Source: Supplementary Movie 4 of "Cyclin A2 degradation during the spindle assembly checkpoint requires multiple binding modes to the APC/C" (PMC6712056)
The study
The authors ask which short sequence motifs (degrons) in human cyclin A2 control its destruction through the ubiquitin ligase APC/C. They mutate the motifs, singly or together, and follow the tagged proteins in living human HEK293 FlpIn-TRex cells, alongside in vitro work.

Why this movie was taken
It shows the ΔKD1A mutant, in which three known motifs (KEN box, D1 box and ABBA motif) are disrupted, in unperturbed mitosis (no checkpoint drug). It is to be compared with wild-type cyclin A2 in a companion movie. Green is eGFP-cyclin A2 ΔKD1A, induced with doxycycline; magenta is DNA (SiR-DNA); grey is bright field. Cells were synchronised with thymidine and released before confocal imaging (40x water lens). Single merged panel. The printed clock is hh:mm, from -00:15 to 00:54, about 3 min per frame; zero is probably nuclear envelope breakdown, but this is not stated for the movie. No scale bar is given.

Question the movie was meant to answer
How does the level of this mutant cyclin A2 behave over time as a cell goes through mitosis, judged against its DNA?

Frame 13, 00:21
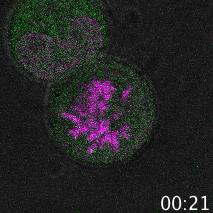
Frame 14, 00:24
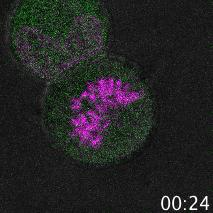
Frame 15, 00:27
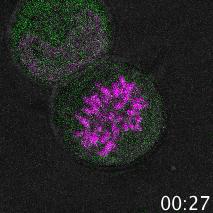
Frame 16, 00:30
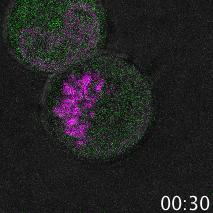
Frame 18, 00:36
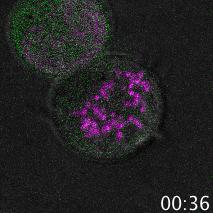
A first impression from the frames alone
Mutant cyclin loss looks biphasic: slow in prometaphase, then faster from about three to six minutes before anaphase is evident. The frames show a plateau to about 00:18, small losses to 00:30 (about three fifths left), then larger steps at 00:33 and 00:36 and near-background signal by 00:42, while the neighbour stays bright. Checkpoint-sensitive APC/C substrates such as cyclin B1 and securin typically begin to fall when the checkpoint is satisfied, shortly before anaphase. The inference is that losing KEN, D1 and ABBA partly converts cyclin A2 from a checkpoint-insensitive substrate into one with a weak early phase and a checkpoint-gated late phase. The slow phase could be residual destruction under the checkpoint, and the fast phase destruction by freed APC/C-Cdc20 and later Cdh1. A time lag alone would shift the wild-type curve without changing its shape.

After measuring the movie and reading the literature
Mutant cyclin falls late; two speeds not proven
In the one filmed cell, a human cyclin A2 missing three destruction signals disappears later than the normal protein, but its two-speed loss does not survive a control correction, and the checkpoint explanation is already in the source paper.

Cyclin A2 is normally destroyed soon after the nuclear envelope breaks down, although the spindle checkpoint is then active. In this movie three of its destruction motifs are disabled. The first reader saw slow loss followed by faster loss just before anaphase and inferred a checkpoint-gated second phase.

What counts against that comes first. There is one such cell (1 of 1). The same green measure climbs by about a third early in the cell carrying the non-degradable mutant, and also rises early in ΔD2. That could hide early loss. When the curve is divided by the non-degradable cell's rise, a single straight line is the best model (AICc 18.6, against 20.4 for two slopes). That correction rests on one cell, and the published population shows no such rise, so two rates are neither shown nor excluded. Even uncorrected, two rates only tie with a delayed start and one rate (21.4 and 22.0). The break lies anywhere from 21 to 32.5 min, not three to six minutes before anaphase, and a line suffices up to 00:33.

What holds is that this cell loses the mutant late and in a different shape from wild type. Half is gone at 32.5 min, against 12.2 and 12.6 min in the two wild-type cells, and its loss speeds up where theirs slows. The neighbour stays bright, so bleaching is not the cause.

The biological explanation was reached by the authors. They report that destruction of this mutant is delayed to anaphase, like cyclin B1, and that under an imposed checkpoint arrest it is partly stabilised until reversine switches the checkpoint off. Figure 2d shows this in 11 cells, and Figure 2c gives the unperturbed average of 24, slower early than late but with very wide spread. The checkpoint complex strongly, not completely, inhibits the mutant in vitro. Figure 5f shows slow loss under arrest in other mutants too. Supplementary Figure 3 contains stills of this cell.

Whether this particular cell's change of pace marks checkpoint satisfaction is inference: no checkpoint marker was filmed. Early loss here is faster than under arrest, so gradual weakening is possible but untested, as is any Cdh1 share. Yeast Clb5 shows that losing a motif can delay destruction without the checkpoint.

Verdict: late loss confirmed in one cell, two phases unproven, mechanism already published; little is left as new.

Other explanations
1. Roughly constant-rate (zero-order) loss from 00:03, its start masked by the early rise of the measure or by continued synthesis (about 30%). For: Δall-corrected line is best. Against: correction is from one cell; population Δall in Fig. 2c is flat or slightly falling early, not rising, which points to an optical or cell-specific rise.
2. Delayed onset, then one rate (about 25%). For: ties with two slopes on raw data (22.0 vs 21.4). Against: slow population loss under arrest. Compatible with checkpoint gating.
3. Wild-type curve shifted in time (about 5%). Against: lag+exponential is poor raw and corrected (44.6, 61.7). Only 2 wild-type cells.
4. Focus and shape change making the steep end (about 10% as main cause, likely contributor): the fit bends mainly through 00:36-00:42. Raw bend survives dropping 00:36 and 00:39 (38.6 vs 15.8); corrected, no drop gives a clear second rate.
5. Bleaching (under 2%): neighbour and late Δall are stable.
6. Weaker APC/C binding without the checkpoint: yeast Clb5 lacking ABBA is about 3 min late even without Mad2. May contribute; does not explain the reversine response.

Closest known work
Nearest: PMC6712056 (source, opened): same mutant, same cell, same conclusion, and the checkpoint-off test. Left as new: only a two-rate description of single unperturbed cells, which the movie does not prove.
PMC4647693 (opened in part): yeast Clb5 without ABBA is delayed about 3 min independently of Mad2; a caution, different organism.
PMC7271329 (opened in part): Nek2A, another substrate used under the checkpoint, by different motifs.
PMC11445581 (opened in part): cyclin B1 falls rapidly in metaphase when the checkpoint goes off.
PMC6120658 (search abstract only): Mcl-1, a tail changes checkpoint control of destruction.
Not openable: PMC4195823, PMC2922501, PMC2195776.

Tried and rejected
Fixed neighbour ROI dipped at frames 16-18 (20.1, 21.9, 16.8); replaced by the tracked bright patch. Formal sampling errors favoured two slopes (BIC 24.6 vs 34.5) but were too small; with Δall-derived error the preference over lag+line vanished. Bend before 00:33: not needed. Δall-corrected fit: removes the need for two rates. My first draft said Δall was simply flat; that missed its early rise. The wild-type fits use 8-9 points, ΔD2 only 6, so their shapes are rough. Seven searches; three papers could not be opened.

